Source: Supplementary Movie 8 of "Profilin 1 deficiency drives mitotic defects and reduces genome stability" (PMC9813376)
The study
The authors ask what Profilin 1, a small actin-binding protein, does during cell division. They compare normal cells with cells in which its gene has been knocked out or mutated, using human RPE1 cells, mouse MC3T3 mesenchymal cells and cells from mutant mice.

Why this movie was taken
It is the wild-type control for the MC3T3 experiments; a separate movie shows heterozygous Pfn1 knock-out cells. Cells were held in early S phase with 2 mM thymidine for 30 h, then released into normal medium; recording began about 2 h after release. Imaging is phase contrast in a single panel, with no fluorescent marker, so grey levels do not report any particular protein. 20x objective, one image every 2 min. The yellow clock at top left gives time from the start of recording, not from release; the last usable frame reads about 4 h 12 min, although the full recording is described as 17 h. Red scale bar 50 µm.

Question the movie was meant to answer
How do wild-type MC3T3 cells behave after release from the thymidine block, and when?

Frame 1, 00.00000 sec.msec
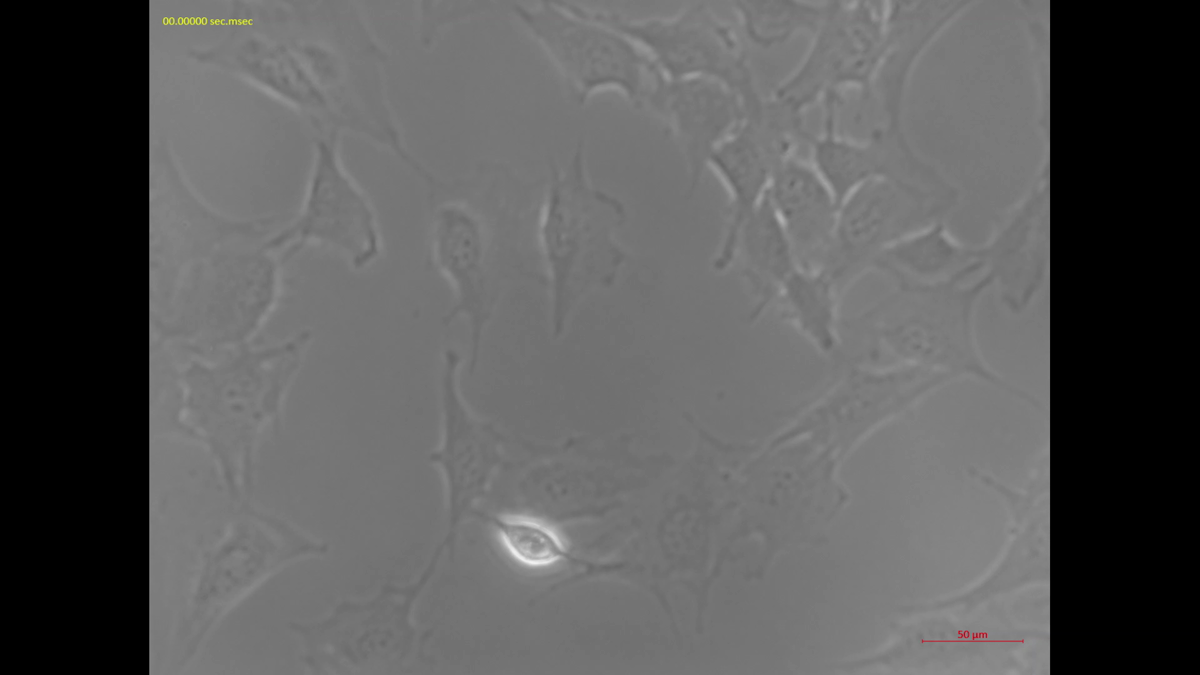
These are MC3T3 cells, mouse mesenchymal cells of the osteoblast lineage that crawl and divide while attached to the dish. Thymidine unbalances their nucleotide pools and stalls DNA replication; after washout, they should finish S phase, pass through G2 and enter mitosis. From other work, a dividing cell loosens its adhesions, rounds up by stiffening its actin cortex, pinches in two with an actomyosin ring, then respreads as the daughters crawl apart and cut the last bridge. Profilin 1 supplies actin monomers to filament builders such as formins, so losing it could disturb several of these steps. This wild-type culture sets the normal behaviour and timing.

About 2 h after release, nearly all the cells are in interphase: they lie flat, extend tapered processes, and many show an intact nucleus with dark nucleoli. That fits cells still replicating DNA, although phase contrast cannot show S phase directly. One cell has drawn its body into a thick, strongly refractile spindle, still tethered by thin processes at both ends. It may be rounding for mitosis, having leaked through the single block, but no condensed chromosomes are clear, so a poorly attached, stressed or dying cell is also possible. Its next shape changes should tell.

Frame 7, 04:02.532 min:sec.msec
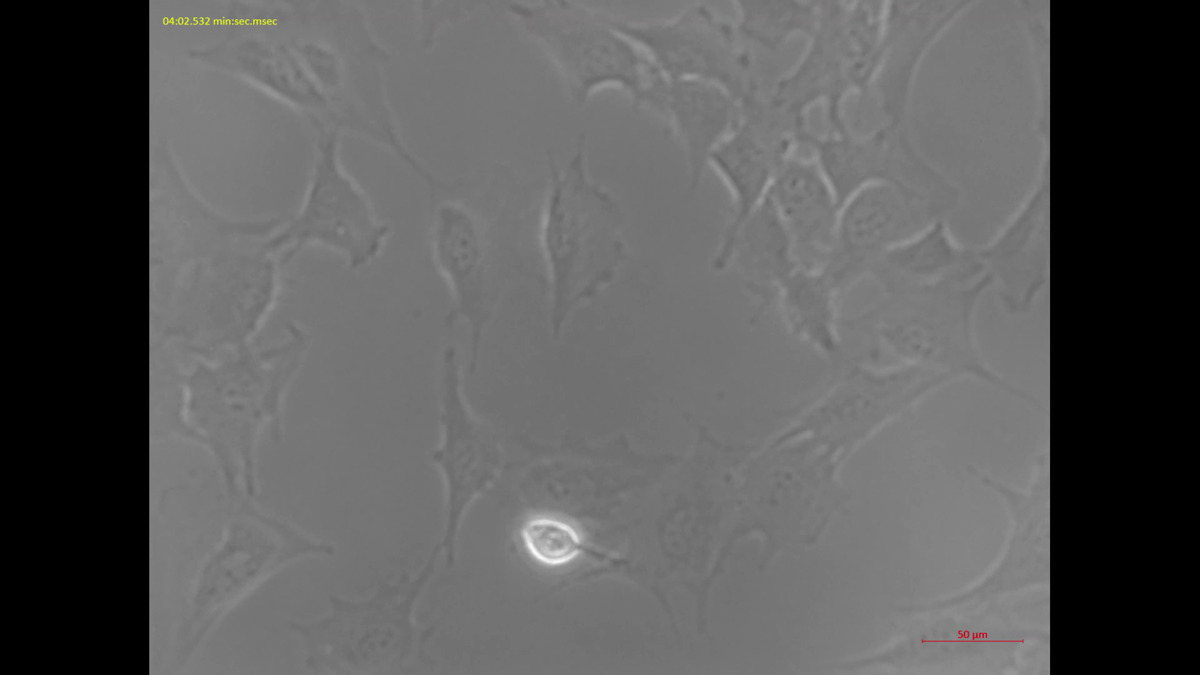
The refractile cell is losing its hold on the dish and becoming more compact. Its two opposed processes had stretched it into a spindle. The one reaching toward the neighbouring elongated cell still held at 2 min but was gone by 4 min, and in those 2 min the body shifted roughly 7 µm toward the remaining tether, becoming a teardrop rounded at its free end. This abrupt shift suggests that the processes were under tension: once one anchor released, cortical actomyosin probably pulled the body toward the other.

This fits mitotic rounding, in which adhesions are dismantled while thin retraction fibres persist, but a migrating cell releasing its tail or a dying cell detaching could look similar. The interior stays granular, with no clear chromosome plate, and no blebs appear, so the choice remains open.

The other cells remain flat, with only modest edge remodelling, and none has visibly begun rounding, as expected this early after release.

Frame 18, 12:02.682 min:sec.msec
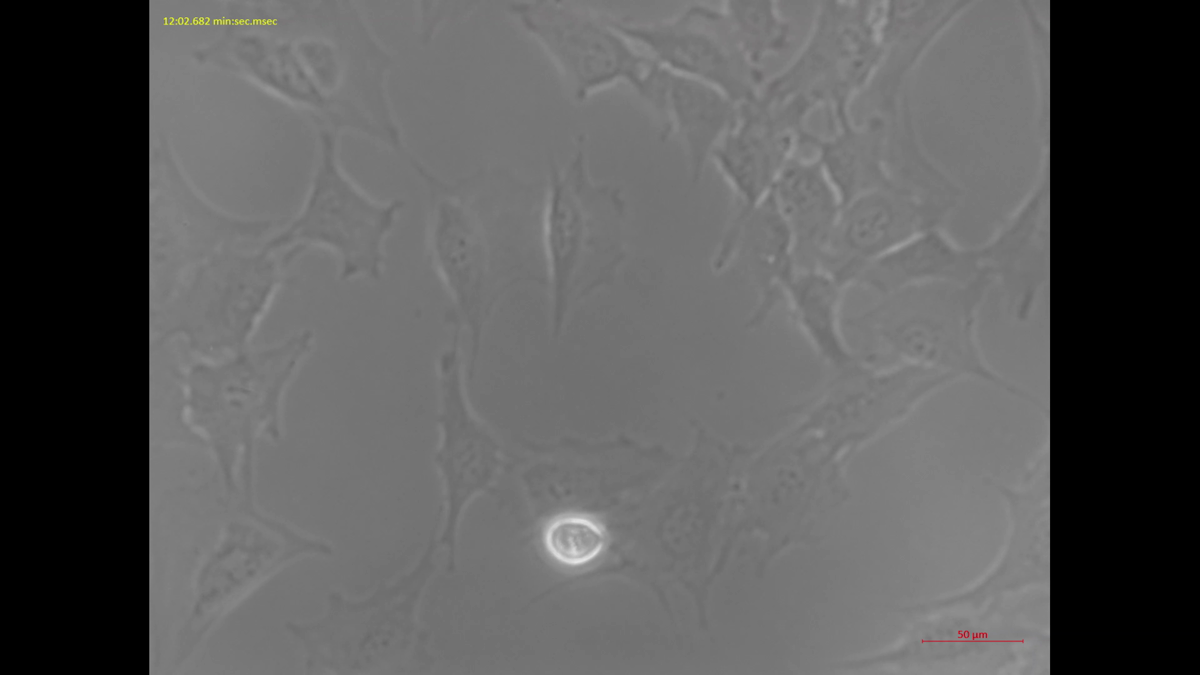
The bright cell has nearly completed rounding, and its interior now favours mitosis over simple detachment. Over 8 min the body moved steadily about 10 µm toward its remaining anchor while the tether shortened from a clear stalk to a slight point. This gradual approach contrasts with the earlier abrupt shift: the anchor apparently held while the cell reeled itself in, probably through cortical actomyosin tension as its adhesions were dismantled. Fine retraction fibres could remain below what this objective resolves.

Inside, the scattered granules have given way to a narrow band across the middle, roughly perpendicular to the former tether axis. This is probably chromosomes aligning into a metaphase plate seen edge-on, although the thick cell's phase optics make that provisional. The smooth outline without blebs also argues against apoptosis. Separation of the band into two masses would settle it.

The neighbours still adjust their edges and processes but remain spread, so this cell is ahead of the visible population.

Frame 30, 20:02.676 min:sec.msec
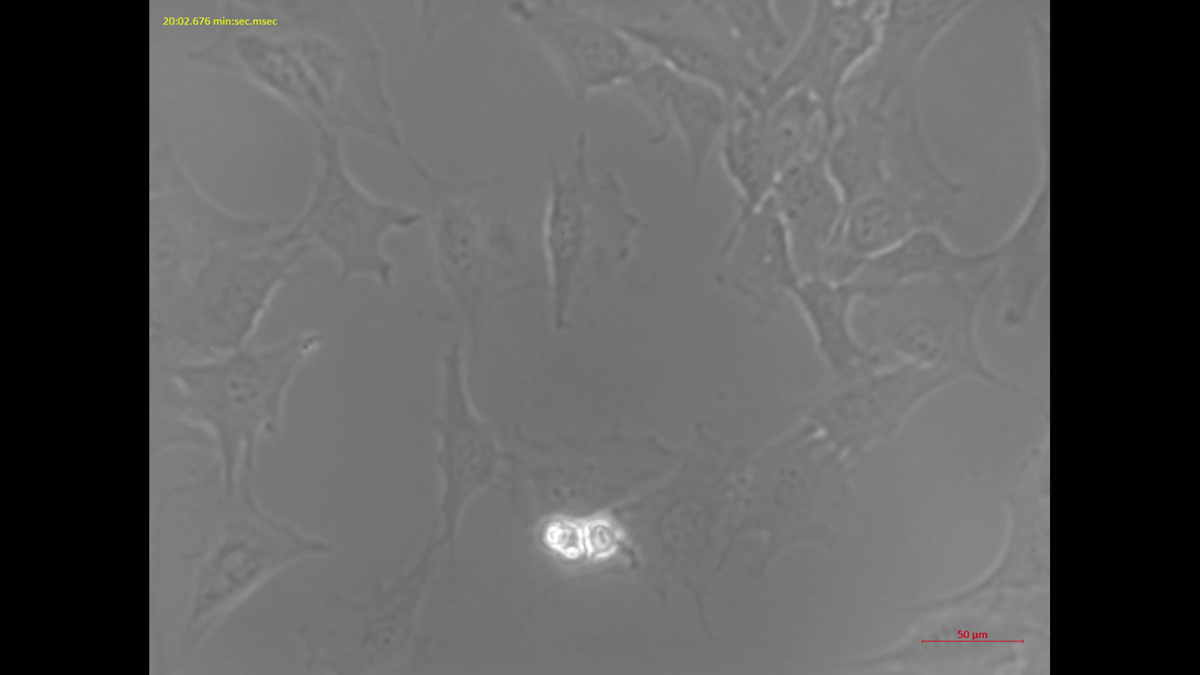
The cell has divided its chromosomes and is pinching in two, which settles the earlier question: the rounding was mitotic and the midline band was a metaphase plate. By 14 min the cell had lengthened slightly and the single band was gone, placing anaphase onset probably between 12 and 14 min. By 16 min two separate chromosome masses faced each other across a waist, and by 18 min the furrow had cut deeply between two rounded daughters. An actomyosin ring presumably drives this ingression. Division ran along the former tether axis, as expected if retraction fibres guide the spindle (PMC4910015).

At 20 min the daughters press together along a flattened boundary. One bulges in bright lobes, probably blebs that relieve cortical pressure; the other fills out a thin, dark extension on its outer side, along the line where the old tether had faintly persisted, so early respreading may be reusing a surviving retraction fibre. Abscission is not shown, and a thin bridge may persist.

Dividing so soon after release, this cell probably escaped the early-S arrest or had been stalled late in S phase. Its neighbours remain spread.

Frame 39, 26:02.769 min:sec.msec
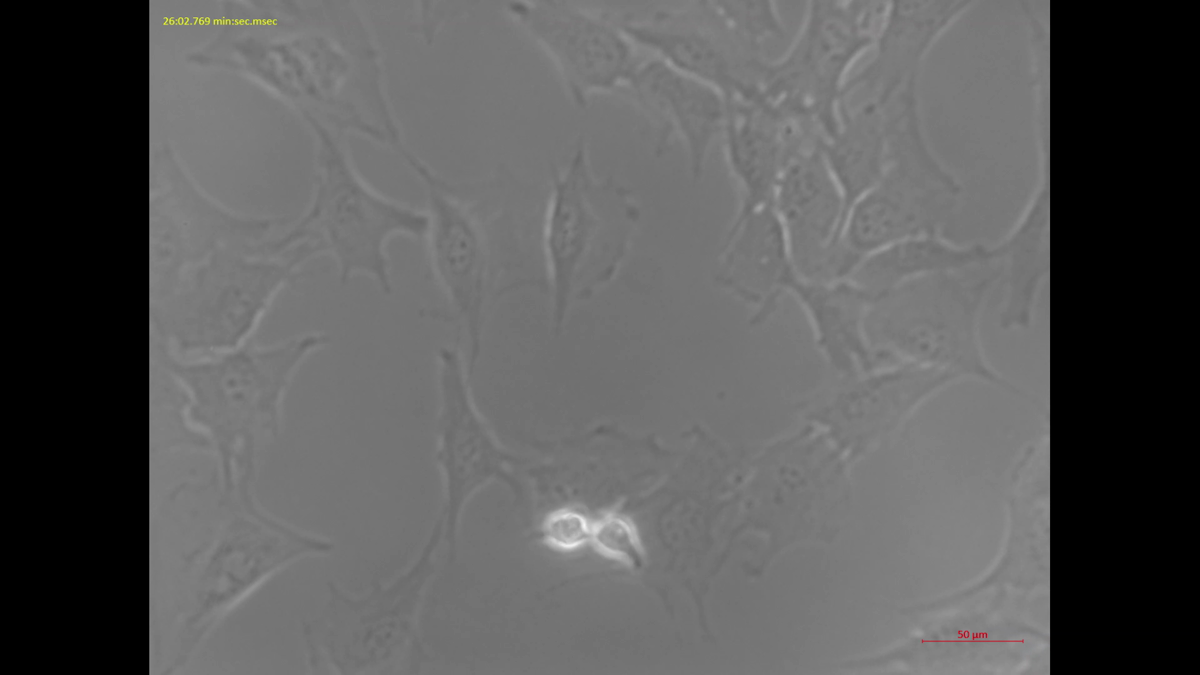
The daughters have moved from furrowing into respreading, while still joined at a narrow neck. By 22 min the bright lobes had gone and both cells had smooth outlines, so the blebbing was brief. This fits polar blebs being retracted as a new actin cortex assembles beneath them. Their broad, flattened contact also shrank to a point, consistent with a finished furrow and a remaining intercellular bridge, though neither a midbody nor abscission can be resolved.

Respreading is unequal. The daughter that already had an outer extension lost refractility first, by 24 min, and by 26 min it had flattened into a teardrop tapering away from its sister. A short bright spur also rises beside the neck, in line with a faint seam already present at 16 min, so it is probably the lifted border of the flat cells beside it rather than a new process. Its sister stayed round and bright longer and now shows only a small outer projection. The leading daughter lies on the side of the last surviving tether; in other cultured cells, daughters respread along retraction fibres (PMC7614879), so leftover attachments may have given it a head start. Actin-driven protrusion and new adhesions probably power this outward spreading, about 12 min after anaphase onset.

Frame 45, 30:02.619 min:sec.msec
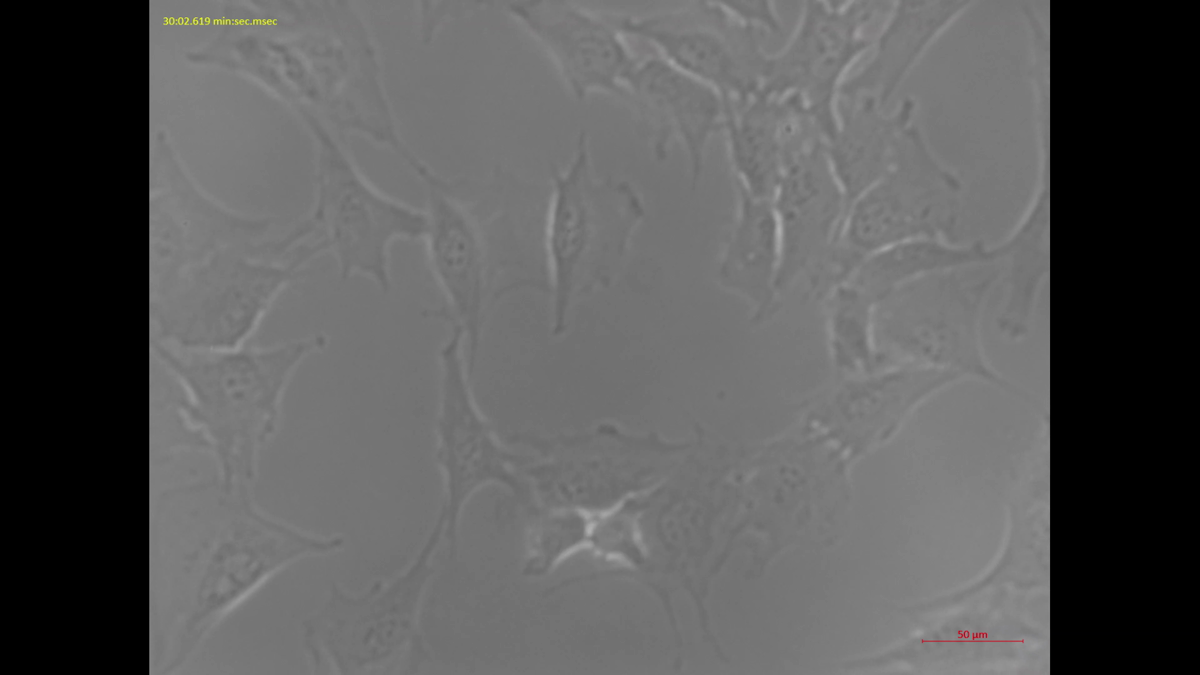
Both daughters have now largely flattened, and the lagging one has caught up. It was still a bright sphere at 26 min, became lobed and irregular by 28 min, and by 30 min is a thin sheet with a broad outer margin. So fast a change suggests that its cortex relaxed while new adhesions formed and Arp2/3- and formin-built actin, probably supplied by Profilin 1, pushed its edge outward. Any head start for its sister from leftover tethers was worth only minutes.

The sister has widened too, and the bright spur near the neck has joined the seam that runs between the adjoining flat cells, which supports reading it as a cell border. The two daughters still meet at a short, thick seam flanked by concave edges, which suggests tension between outer adhesions and a shared junction or bridge; abscission is not shown. Most rounding reversed within about 18 min of anaphase onset.

In the denser cluster, a stretched connection between interphase cells gave way between 26 and 28 min and one side recoiled against its neighbour, as expected of a tail or contact under tension.

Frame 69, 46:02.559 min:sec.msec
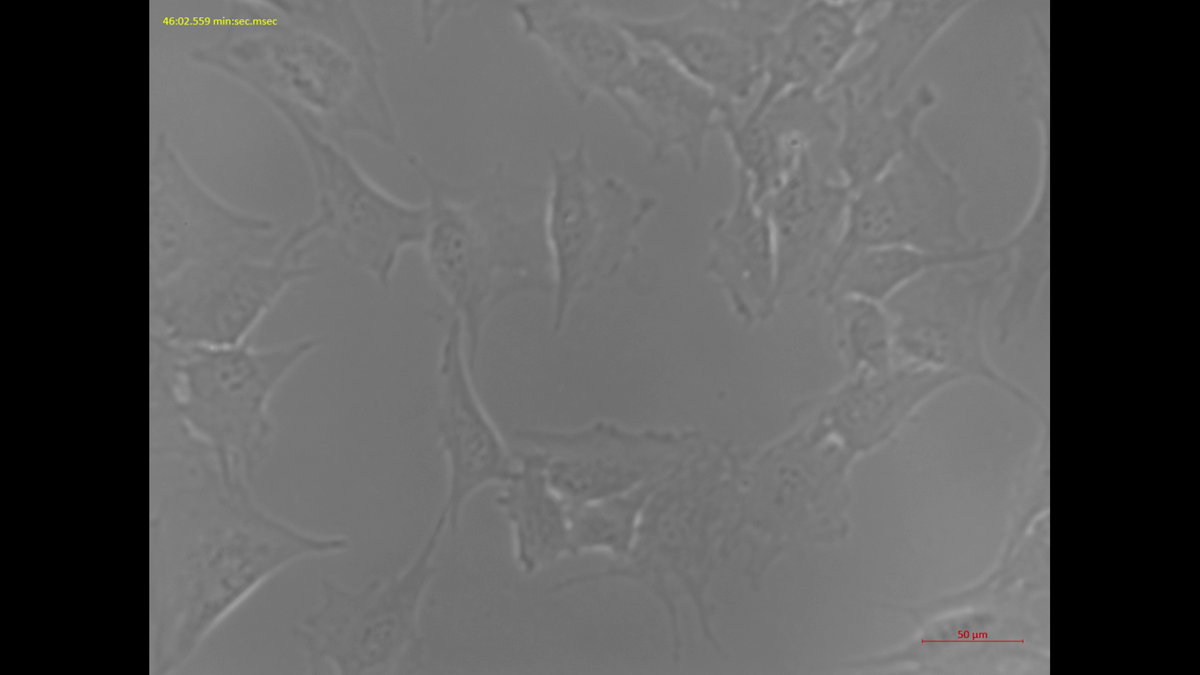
The daughters have finished most of their respreading and are settling into separate interphase shapes. The thick seam joining them thinned and lost most of its refractility by 38 min, so their cortices have relaxed at the old cleavage site. A small bright body remains between them at 46 min, possibly a midbody or its remnant, but phase contrast cannot show whether abscission has occurred.

The daughter that spread later has stretched roughly perpendicular to the division axis, one end reaching the junction with the elongated neighbour and the other ending in a dark, probably ruffling tip. Its sister stays a compact polygon with taut, concave edges, perhaps because flat neighbours confine it. Adhesion and actomyosin tension now seem to shape both, about 33 min after anaphase onset, and they have not yet crawled apart.

The neighbouring flat cell keeps ruffling into open space, and other cells remodel their edges. None is rounding, so no synchronous mitotic wave has begun.

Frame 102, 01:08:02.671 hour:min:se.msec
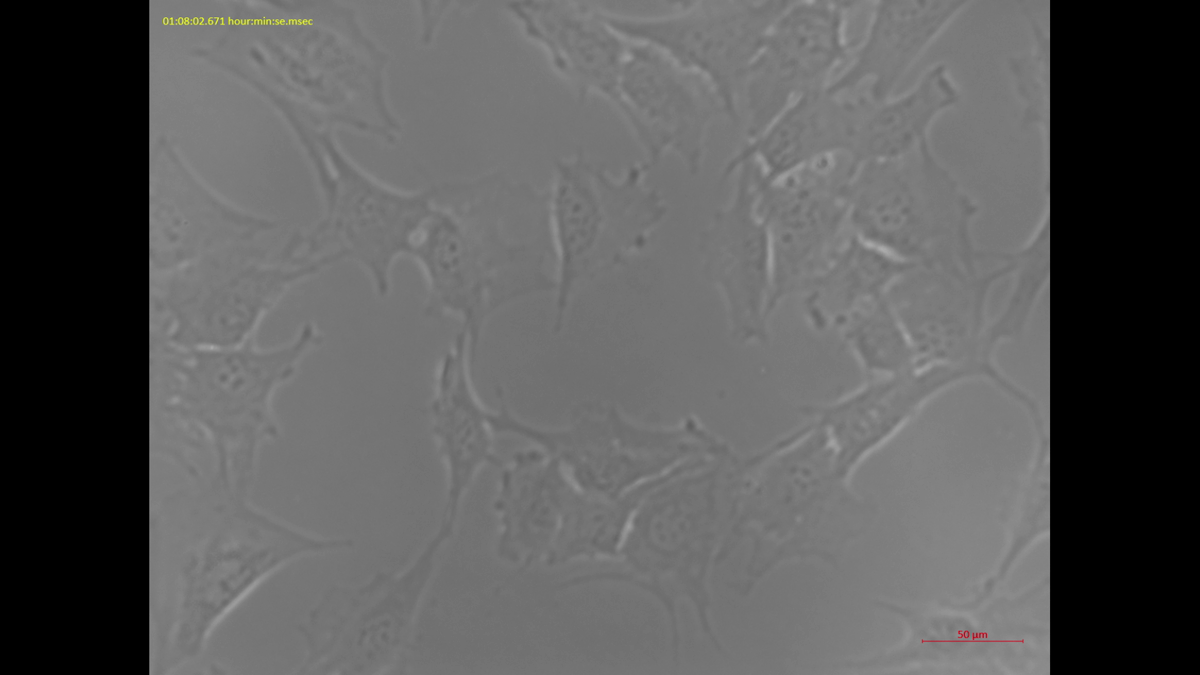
The daughters have moved from post-mitotic respreading into ordinary interphase behaviour. The later-spreading daughter was a narrow strip until about 52 min, then broadened quickly, and by 60 min had a wide, irregular margin facing open space. Its dark, shifting edge is probably ruffling, driven by Arp2/3-built branched actin at a free border. That daughter also drew away from the elongated neighbour, opening a gap by 56 min. Its sister remains compact between it and the flat cells, and faint nucleolus-like spots in both suggest that nuclei have re-formed. About 55 min after anaphase onset, the pair still lie side by side. The small bright body between them is no longer distinct, but that does not prove abscission.

In the dense cluster, a cell wedged between neighbours pushed a ruffling lamella into open space between about 60 and 68 min, as in migration. No other visible cell is rounding about 3 h after release, consistent with the rest still replicating DNA or in G2.

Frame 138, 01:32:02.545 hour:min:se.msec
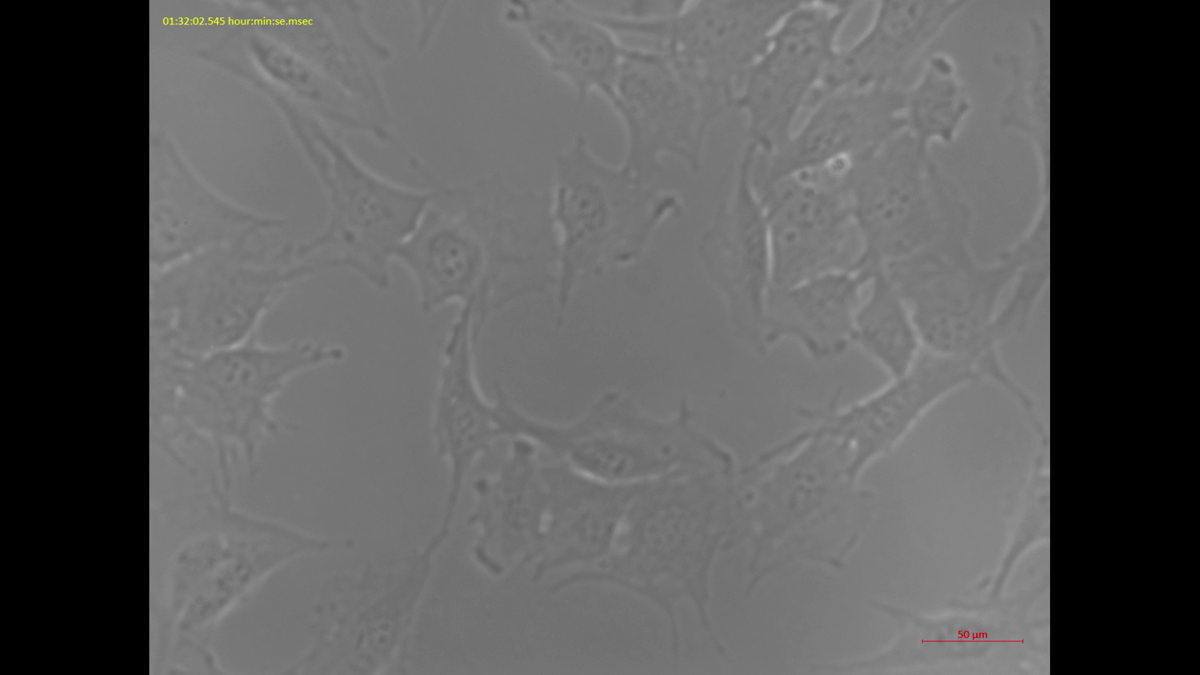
The interphase cells are reorganising contacts and protrusions; no second mitosis is evident about 3.5 h after release. In the dense cluster, the wedged cell kept spreading into open space behind a dark ruffling rim until about 88 min; by 92 min its margin was scalloped and partly drawn back. This is typical protrusion and retraction, with actin assembly opposed by actomyosin tension.

At the cluster's outer side, an elongated cell pulled in its rear, becoming compact by 88 min while thin strands still linked it to its neighbour. Its ruffling outer edge favours contact release during migration, but early mitotic rounding cannot be excluded because the cell is thicker and its nucleus unclear.

The more compact daughter has flattened into the spaces beside its neighbours, so its earlier confinement has eased, while its sister still ruffles at the free margin. A bright bar between them, distinct again by the end, runs along their border rather than across it, suggesting a raised contact or narrow gap more than a midbody. Abscission remains unresolved.

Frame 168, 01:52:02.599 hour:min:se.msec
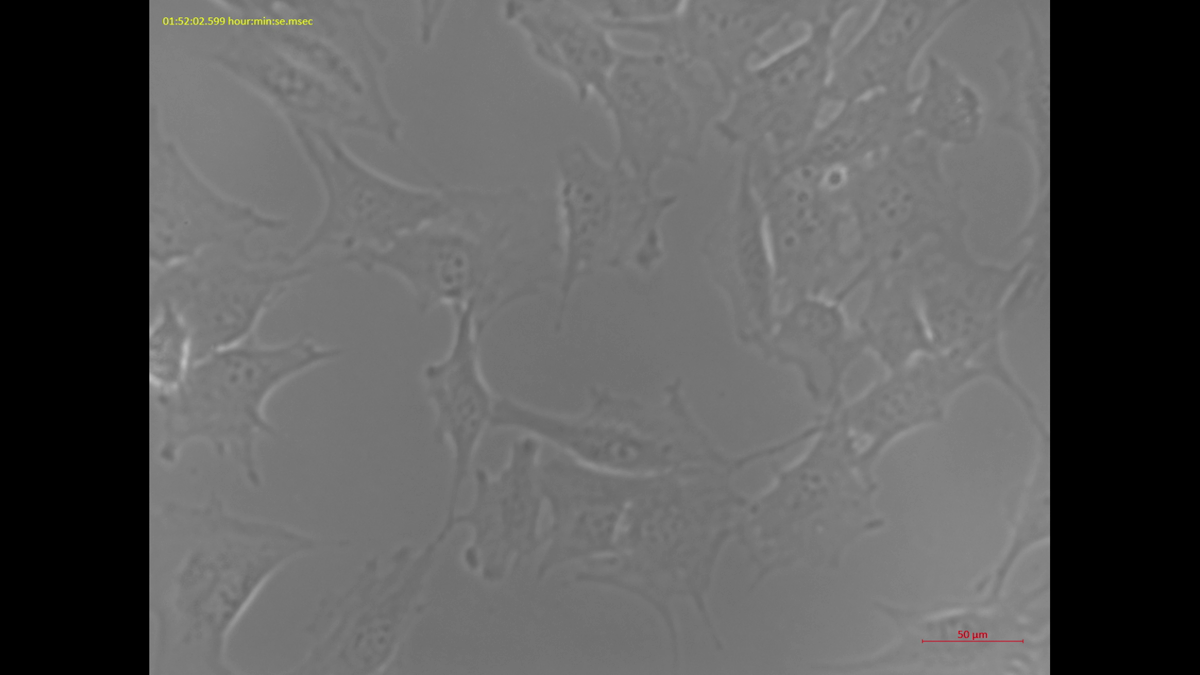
The culture is still mainly crawling and reshaping in interphase, but a cell at the edge of the field may be starting to contract. The compact cell outside the dense cluster flattened again by 112 min without dividing, so its earlier thickening was probably part of migration rather than mitotic rounding.

Between the daughters, the bright bar has lengthened into a lens with pale margins, which favours a cell-free gap and weakens the midbody reading; abscission could have happened unseen. The more exposed daughter still ruffles at its free border. In the dense cluster, the wedged cell has drawn in its broad lamella and extended a narrower process that seems to meet the cell below, showing protrusion being redirected.

Between 108 and 112 min, the cell cut off by the field edge, beside a spread neighbour, became strongly refractile with a sharp, spiky border. It is probably thickening: early mitotic rounding, retraction or detachment are all possible, and no chromosomes are resolved. This is about 3.9 h after release.

